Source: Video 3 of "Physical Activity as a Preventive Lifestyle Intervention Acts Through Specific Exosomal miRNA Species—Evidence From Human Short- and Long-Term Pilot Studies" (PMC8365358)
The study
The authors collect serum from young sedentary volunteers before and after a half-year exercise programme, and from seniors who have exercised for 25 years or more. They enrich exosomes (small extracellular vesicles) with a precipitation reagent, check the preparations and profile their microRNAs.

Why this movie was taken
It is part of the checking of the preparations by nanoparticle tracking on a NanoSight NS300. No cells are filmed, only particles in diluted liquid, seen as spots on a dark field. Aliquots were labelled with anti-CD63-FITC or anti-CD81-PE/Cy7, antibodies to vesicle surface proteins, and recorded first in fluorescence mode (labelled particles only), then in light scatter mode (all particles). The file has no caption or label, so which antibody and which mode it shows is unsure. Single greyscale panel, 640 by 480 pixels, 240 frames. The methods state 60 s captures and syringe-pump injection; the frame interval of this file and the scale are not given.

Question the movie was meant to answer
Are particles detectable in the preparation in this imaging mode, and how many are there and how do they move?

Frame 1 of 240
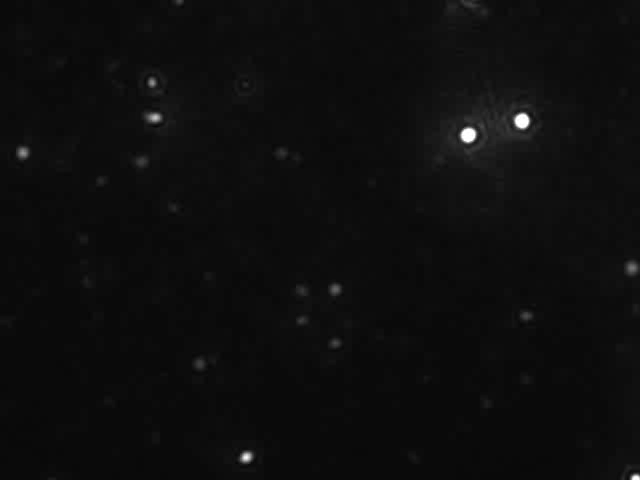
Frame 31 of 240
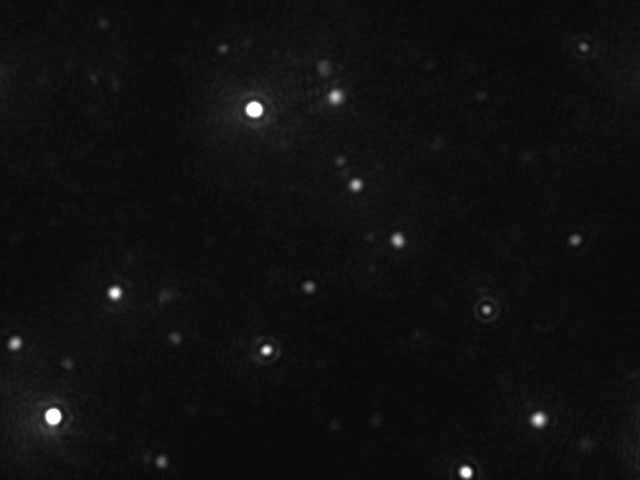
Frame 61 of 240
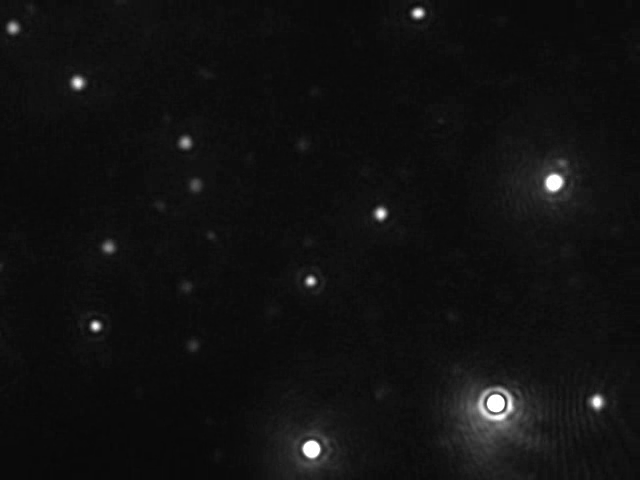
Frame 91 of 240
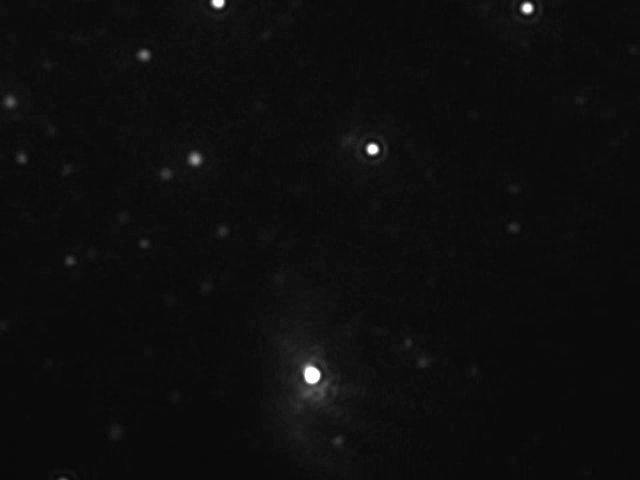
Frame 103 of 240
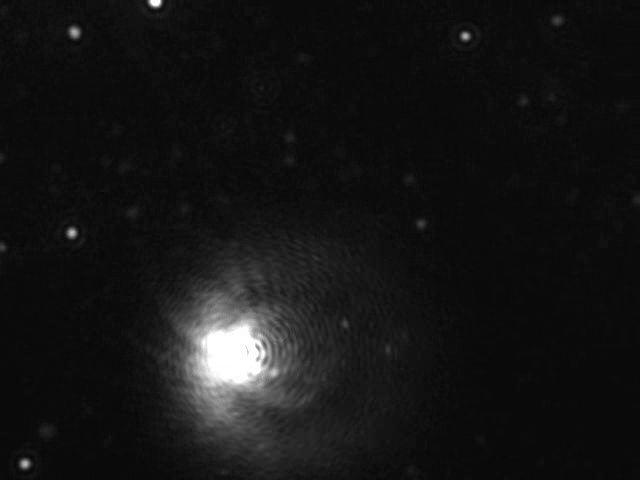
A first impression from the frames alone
The file filed as a separate supplementary video is the same recording as Video 1. An earlier comparison, recorded in my summary, found this file identical frame for frame to the paper's Video 1. Independent captures of a drifting, Brownian suspension cannot repeat every particle position. The two files therefore cannot represent two antibodies or two imaging modes, and at least one condition used to check the preparation has no video behind it. The likeliest cause is an upload mistake, but it limits what can be said about CD63 or CD81. The contact sheets here show only one of the two files, so the identity rests on that earlier comparison.

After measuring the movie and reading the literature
Two supplementary vesicle videos are one recording
Two of the four videos available for checking antibody-labelled blood vesicles are the same recording in every pixel of all 240 frames, so these four files hold only three recordings.

Serum vesicles labelled with antibodies to CD63 or CD81 were filmed drifting through a laser-lit chamber, first for fluorescence and then for all scattered light. Two antibodies and two modes should give four recordings, and four videos were available. They hold three. Video 3 and Video 1 decode to the same pixels: 240 of 240 frames match at the same index, the largest difference is zero and the checksums agree. Videos 2 and 4 share no frame with them or with each other, so the test could have failed. Particles jitter at random in flowing liquid, and two captures cannot agree particle by particle and in compression noise as well. The observation is confirmed.

The cause is not seen. As independent recordings the two files cannot stand for two conditions, as the first reader said. But one recording may have been offered knowingly for both antibodies, because both labelled aliquots came from one vesicle stock. Methods describe two modes for each sample, and Fig. 2C shows two slightly different totals, which favours a slip. I put a slip at 60% and sharing at 30%.

Which mode the doubled file shows is also inferred. It is brighter and more crowded than Videos 2 and 4, and between bright, isolated pairs it has stripes that turn with the pair: 52 of 79 off-grid windows, against 28% by shuffling. Scattered laser light makes such stripes; fluorescence from separate particles does not. Three results weaken this. Without the isolation filter the score is 57 of 345, no better than chance. Only 5 of 20 pair tracks, the long ones among them, are mostly aligned. And Video 4, a fluorescence movie by elimination, has the stripes too, in 11 of 14 windows from two tracks, so stripes do not tell the modes apart. Camera level was set by hand for each sample, so brightness does not either. I put light scatter at 75%.

Video 4's stripes could mean that it is not a clean fluorescence recording, or that laser light leaked around a few very bright particles. Video 2, with 2 of 8 windows, gives no support.

The reported percentages, 83.87% and 76.95%, are not overturned: they come from replicate captures that were not among these files. The text and tables read do not label the videos, and the 2021 corrigendum concerns funding. One of seven supplementary links was not available to me. The event is of a known kind: another journal corrected a paper in which one video was posted as two. It matters for this paper's record and says nothing new about vesicles. The original captures with camera level and filter position would settle it.

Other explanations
(a) One recording knowingly used as the shared reference for both antibodies, about 30%: for, same stock, alternate positions 1 and 3; against, Methods and two totals in Fig. 2C; no statement of sharing found. (b) Retrieval or repository packaging error rather than the published set, about 10%: the files were opened under separate names and Videos 2 and 4 differ, but the publisher's copy was not available. (c) Independent captures that look alike: excluded, pixel difference 0 in 240 of 240 frames. (d) The doubled file is a fluorescence recording, about 25%: Methods put FM first, which would put FM at 1 and 3, and filter leakage could give the stripes; the higher spot count is against it.

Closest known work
Nearest: PMC9341042 (opened), a J Neuroinflammation correction stating that ESM video 9 was mistakenly duplicated as ESM video 10. Same: one supplementary video filed under two conditions. Different: another paper and subject, and acknowledged and fixed there. What is left as new is only this instance. PMC8648001 (opened): corrigendum to this paper, funding only. PMC6707283 (passages opened): method paper behind the FM:LSM percentage (500 nm long-pass filter, FM then LSM of the same sample, five replicates); it names halo effects of bright particles and reports no duplication. PMC12505991 (opening only): journal screening for duplicated images.

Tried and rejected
Frozen or repeated frames: none. Videos 2 and 4 as copies or offsets: no match found, weak search. First stripe score along the line between particles: not discriminating, since period did not fall with separation (correlation -0.01 in Video 1, -0.11 and -0.21 in 2 and 4), dropped. Second test on all pairs: 27% aligned in Video 1, 2 of 8 in Video 2, 28 of 36 in Video 4, but confounded by horizontal pairs on the codec grid. Off-grid pairs only: Video 1 57 of 345 (chance 17%), Video 2 2 of 8, Video 4 11 of 14. Isolated pairs, a filter chosen after seeing that result: Video 1 52 of 79 off-grid (shuffled 28%, 95% bound 34%), yet only 5 of 20 tracks have most windows aligned (the longest ones do: 33 of 40, 31 of 34, 16 of 17); Video 2 2 of 8; Video 4 11 of 14 in 2 tracks. Windows within a track are not independent. FM:LSM from spot counts: depends on threshold and camera level, cannot test 83.87% or 76.95%. Notice about these videos: none found.

